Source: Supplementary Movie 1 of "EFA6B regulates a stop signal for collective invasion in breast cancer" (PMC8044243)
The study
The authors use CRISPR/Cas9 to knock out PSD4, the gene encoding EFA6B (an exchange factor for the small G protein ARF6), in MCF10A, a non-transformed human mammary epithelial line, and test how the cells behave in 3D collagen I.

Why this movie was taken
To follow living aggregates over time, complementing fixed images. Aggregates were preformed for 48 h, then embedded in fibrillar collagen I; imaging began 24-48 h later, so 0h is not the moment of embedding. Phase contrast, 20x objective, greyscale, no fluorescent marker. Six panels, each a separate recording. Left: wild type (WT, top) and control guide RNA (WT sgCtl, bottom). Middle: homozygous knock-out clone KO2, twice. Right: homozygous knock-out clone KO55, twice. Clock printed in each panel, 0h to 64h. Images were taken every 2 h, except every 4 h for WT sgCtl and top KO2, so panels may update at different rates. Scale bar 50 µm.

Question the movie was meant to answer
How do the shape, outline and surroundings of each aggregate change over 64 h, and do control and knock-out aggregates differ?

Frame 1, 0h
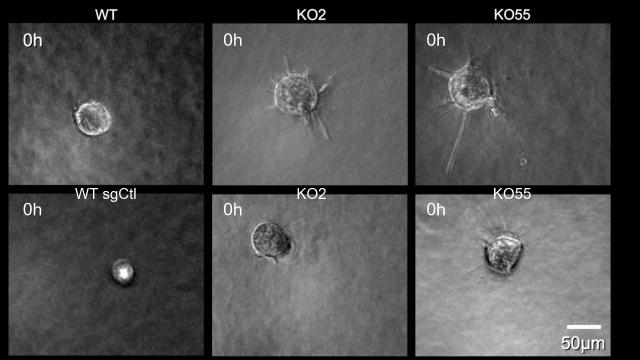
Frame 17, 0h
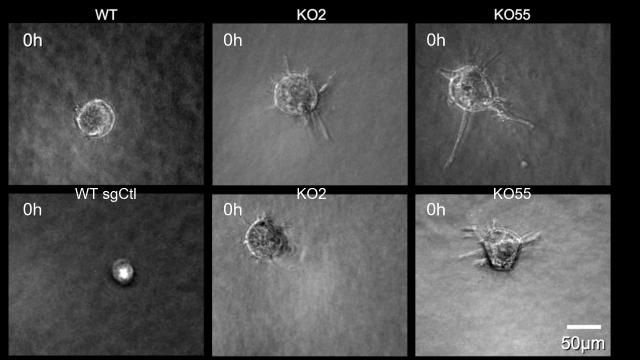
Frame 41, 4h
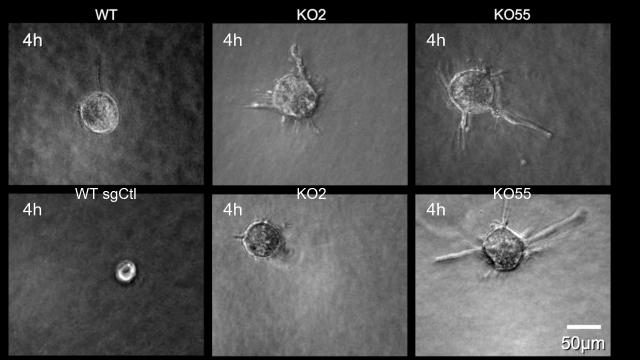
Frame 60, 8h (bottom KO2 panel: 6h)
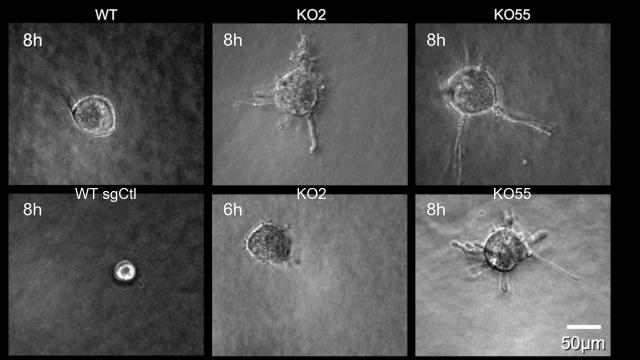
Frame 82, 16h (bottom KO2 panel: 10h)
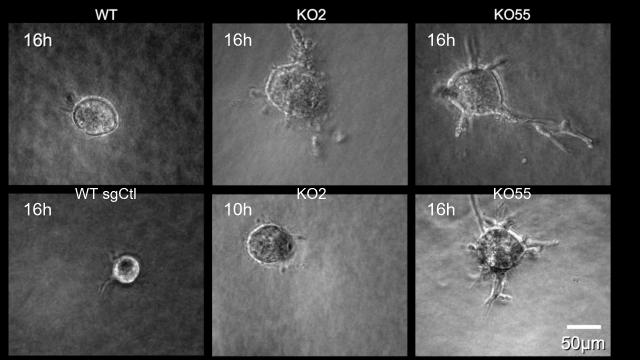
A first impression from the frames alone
A dark, rimless pole at 0h sits where the invasive strand emerges 20 h later. Seen: at 0h one side of the nearly round lower KO2 aggregate is already darker and lacks the smooth bright rim of the opposite side. It bears a blurred lump at 0-4h and stays dark at 12-14h. The first long arm leaves from it at 20h, a dark patch marks the arm's base at 22h, and the thick strand has a dark base there from 48h to 64h. The opposite pole keeps its rim much longer. Inference: the invasion site may be fixed before any long arm exists, for example by denser cells, a local loss of boundary tension, or cells already protruding out of plane. A pole fixed in the gel would also argue against whole-aggregate rotation in this knock-out. The notes call this aggregate delayed and do not report the early asymmetry. Limits: one aggregate, a 22h-48h clock gap, and contrast that depends on thickness and focus.

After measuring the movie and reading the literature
Dark side holds a second, smaller round body
In one knock-out cell ball, the dark side that seemed to foretell where invasion starts holds a second, smaller round body touching the ball; the main arm later leaves near it, but whether the body fuses with the ball or chooses the site is untested.

The first reader saw a nearly round EFA6B-knock-out aggregate with one dark, rimless side and proposed that this pole marks where invasion will begin. Two tests that a causal claim needs cannot be run here: z-stacks or nuclei, to show what the pole is made of, and enough aggregates to test prediction.

The dark side is real at 20x. The right half is darkest in 12 of 12 images from 0 to 22h, and the left rim is about 70 grey levels brighter than the right at 0h. But the same aggregate was filmed at 4x in Supplementary Movie 2, and there the darkest point is on the left in 12 of 12 images. Grey level therefore depends strongly on optics and focus. Two of three other knock-out aggregates also lack a right-hand rim.

What the 4x view does show is a second, smaller round body at that pole, 20-23 um across beside a 55-58 um ball. It overlaps at 0h, just touches at 2-4h and overlaps again from 6h. The blurred 20x lump sits at the same place. A second disc lowers the fit residual by 36-49% at 0-10h, against 5%, 7% and 18% in the other KO2 aggregate. A clear second body was found in one of the two. After 16h the fits are uneven and a bump is visible again at 18h, so absorption is inferred. A dark spot near its last position at 54-64h fits retention, or simply thickness.

Does it predict invasion? One arm appears near it at 20h, at about -41 to -45 degrees, and becomes the thickest strand. The body lay at -24 to -41 degrees at 12-20h but at -5 to -27 degrees earlier, so the early match is only approximate. An upper-right arm came first and an upper strand also thickened. A sheet on the left and a neighbour on the right may have selected the strand. Elsewhere the dark-sector rule has no clear success in three aggregates. The pole says nothing about rotation.

The source paper uses both movies only for collective invasion; its aggregate figures are endpoints. The nearest published result describes peripheral aggregates in 9/29 MDA-MB-231 spheroids whose regions later form protrusions. Parental MCF-10A aggregates reportedly do not coalesce in Matrigel. What remains new is one similar arrangement in an EFA6B knock-out, with cause untested. The predetermined-pole reading should be dropped.

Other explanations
1. Intrinsic fixed pole of one aggregate (dense cells, lower boundary tension). For: 12 of 12 time points dark on the right at 20x. Against: 12 of 12 darkest on the left at 4x; second body visible; upper-right arm first. Likelihood 0.05.
2. Mainly shading or focus. For: 2 of 3 other knock-outs lack the right-hand rim; darkness reverses with the objective. Against: WT (darkest 180 deg) and top KO55 (85 deg) do not share the direction, and a body is really there. Likelihood 0.25 as the main cause of the darkness.
3. The small body is a bud of the same aggregate that pinches and returns. For: it overlaps at 0h before becoming tangent. Against: nothing decisive; its origin predates the movie. Likelihood 0.25 as its origin.
4. Strand persistence set by neighbours or matrix. For: a sheet arrives from the left by 48h, the strand grows right, and its tip branches reach towards the right neighbour's strand. Against: the arm starts at about -40 deg, not at that neighbour (about -12 deg, by eye). Likelihood 0.45.
5. Chance match of strand and pole. Likelihood 0.35.
Rotation: a body outside the main ball cannot show whether that ball rotates. Rotation itself was not measured.

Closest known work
Nearest: PMC13768457 (opened), MDA-MB-231 spheroids in basement membrane extract. Same: small peripheral aggregates in 9/29 spheroids compact, and those regions then form invasive protrusions; origin (from the spheroid or from converging clusters) left open. Differs: cancer line, other gel, no EFA6B. Left as new: only that a similar arrangement appears once beside an EFA6B-knock-out MCF10A aggregate in collagen.
PMC4366230 (opened): parental MCF-10A aggregates in Matrigel did not coalesce even in close contact; tumorigenic ones did. Differs: gel, no knock-out, no strand site.
PMC3972096 (opened): human breast cells in collagen elongate and branch with local fibre alignment; supports the matrix rival.
PMC8887745 (not opened, abstract opening): invasion favours radial fibres; a lead only.
PMC8044243 (source, opened): see above.

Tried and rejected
1. First automatic masks included the halo; replaced by circles placed by eye. 2. Threshold plus distance peaks missed the small body at 4h although visible; replaced by the two-disc fit, unreliable from 16h. 3. Dark sector at 0h against later strand in 3 other knock-outs: top KO55 darkest upward (85 deg), main strand lower right (fails); bottom KO55 darkest at -72 deg, strands all round; top KO2 weakly dark at -46 deg with arms already there, later growth mainly up and down. 4. Landmark drift check noisy, with apparent jumps of several pixels; whole-field correlation gave 0-0.2 px but may lock to fixed pattern. 5. Tracking the darkest point at 4x as the small body: rejected for 0-22h because it finds the left edge. 6. Rotation not measured (2h interval). 7. No WT control for contact exists in the movies opened.

